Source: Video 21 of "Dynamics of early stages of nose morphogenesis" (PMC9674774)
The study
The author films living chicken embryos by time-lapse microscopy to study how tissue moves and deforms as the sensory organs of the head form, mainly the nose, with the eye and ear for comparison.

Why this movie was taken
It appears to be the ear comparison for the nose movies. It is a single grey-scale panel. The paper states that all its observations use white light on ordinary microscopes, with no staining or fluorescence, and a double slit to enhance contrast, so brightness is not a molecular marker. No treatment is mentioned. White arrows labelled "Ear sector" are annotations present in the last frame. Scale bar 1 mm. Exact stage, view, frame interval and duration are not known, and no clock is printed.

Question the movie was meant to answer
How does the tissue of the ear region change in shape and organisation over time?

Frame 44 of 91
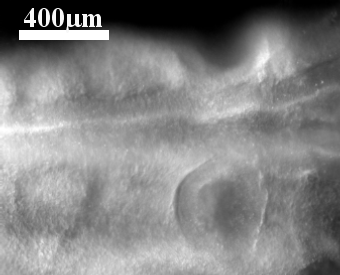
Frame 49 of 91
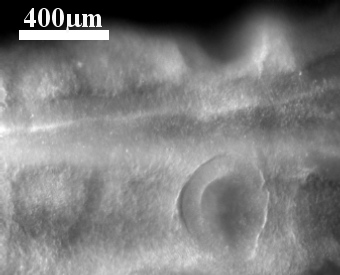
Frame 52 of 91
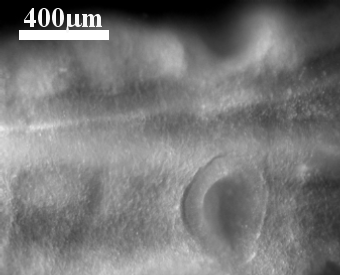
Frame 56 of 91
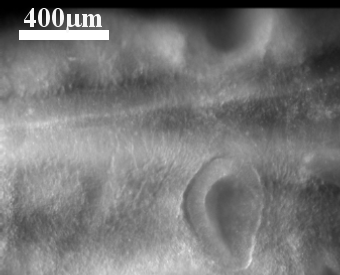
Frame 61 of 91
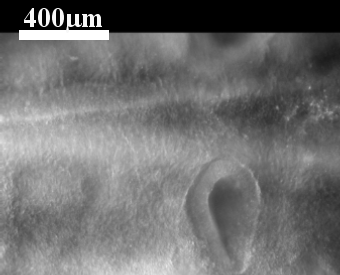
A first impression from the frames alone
A shoulder of nearly constant width stays beside the cavity while the cavity itself narrows. Seen: from about frame 44 an inner arc lies roughly 100 µm inside the tailward rim. By frame 61 this pale band is almost as wide, although the mouth has lost about 80 µm since frame 44, so most of the narrowing falls on the deep cavity. The band persists as a straight oblique bar in frames 63-81. No equal band is visible on the headward side. Inference: the cup may bend at two hinges on one side and one on the other, with the shoulder a distinct tissue zone (for example, placode margin or non-otic ectoderm being drawn in) that moves as a strip. The notes describe the shoulder but not how the narrowing is shared out. An oblique view of a symmetric bowl could also show one wall more than the other.

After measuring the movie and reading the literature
Back edge of closing ear pit keeps width
In the one chick ear pit that could be measured well, a smooth shelf about 90 micrometres wide on the tail side moves headward with almost unchanged apparent width while the opening beside it narrows by a quarter.

What cannot be settled comes first: there are no sections, depth images or markers, and only one ear is resolved well enough to measure. Cause, tissue identity and mechanics are therefore untested, and a second embryo does not clearly repeat the strict one-sidedness.

The ear pit begins as a broad dish beside the hindbrain and becomes a narrow pear-shaped opening. The first reader saw that a pale shelf on the tail side, between the outer rim and an inner crest, keeps its width while the opening narrows. In this ear that is correct. On seven of seven lines the shelf changed by only -12 to +6 µm, while the distance from crest to opposite lip fell by 49-85 µm. The median shelf was 91 µm at frame 44 and 90 µm at frame 62; measuring at right angles to the crest gives 86-94 µm throughout. The shelf took about 4% of the narrowing. Its most dorsal row did narrow, by about 13%.

Markings inside the shelf move headward about 38 µm in frames 44-53, like its rim (31-40 µm), so no flow of tissue through it is visible. In those frames the headward lip is nearly still. Later, in frames 53-61, that lip moves back 31-36 µm on six of seven lines, more than the rim advances. Closure is thus led first from the tail side and then mainly from the head side.

The simplest reading is the tailward lip of the ear cup, riding over the pit as the wall beneath steepens. Some of the cavity's narrowing may be a wall turning out of sight; that is inference, because the pit's inner edge could not be tracked. The opposite ear, in profile, has a groove and crest on its tail side and a plainer head side. The shelf is smoother than outer skin and, early on, close to the pit floor, which argues against outside skin being drawn in, though later frames are less clear. In Video 1 a tailward crest and groove recur in every frame measured, but with a headward-dorsal counterpart, so viewing angle or lighting may exaggerate the asymmetry.

The source paper mentions cell stacking in the ear ridge, and the figures opened do not show this closure. The nearest paper opened, by the same author, describes the pear shape and ridge stacking. Left as new is the measured constant width and the tail-then-head order: a modest detail of a known kind of fold, in one ear.

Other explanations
1. Oblique view or slit lighting exaggerates one wall of a more symmetric bowl. FOR: one viewpoint, directional contrast, and a crest-trough on the headward-dorsal side in Video 1. AGAINST: sharp crest with radial striations, asymmetric opposite ear in profile. About 0.3 for most of the one-sidedness; it would not by itself explain constant width. 2. Non-otic skin drawn over the rim into the band. AGAINST: texture moves with the edges and is smoother than outer skin; outer skin tracking was too poor to exclude slow entry and there is no marker. About 0.1. 3. A distinct mechanical plate with two active hinges on one side. Two creases are seen; activity is untested, and constant projected width could hide contraction offset by changing tilt. About 0.2, overlapping the main reading. 4. Drift or tracking artefact. AGAINST: kymographs, polar map, perpendicular widths and two lip trackers agree. Below 0.03.

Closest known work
Nearest opened: PMC8993754 (same author; passages): ear time-lapse, pear shape with narrow ventral end, asymmetric winding model, cell stacking progressing along the ear ridge. Same ridge and shape change; left as new in what I read is only that the tailward ridge keeps its width while the cavity narrows, and that tail-side motion precedes headward motion. Its figures could not be viewed. PMC4322616 (opened): basal expansion then apical constriction of the chick otic placode; no tailward shelf in the passages read. PMC12505275 (opened): distinct edge cells at the otic border as chick otic edges meet; later and finer scale. PMC9742543 (opened): review of concave pits flanked by convex folds, using tongue, gut and tooth; the general kind. PMC2946559 (opened): Pax2 and placode shape. PMC10045822 (opened): fate mapping, no such shelf. Alvarez and Navascués 1990 (SEM of chick otic shaping and closure, cited) was not readable and may show this lip.

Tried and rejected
Rejected drift or splices and proportional narrowing (band -3.6%, remainder -24.8%). Checked tilt: perpendicular widths agree with horizontal ones. Checked unstable lip tracking on rows 190-200 of a check by a smooth-path tracker: share unchanged. Wide-window texture tracking was confounded by band edges and repeated with small windows. Withdrawn: a measured claim that the pit-floor edge is fixed. Five literature searches aimed at otic cup folding and closure found no match; older papers are not open.

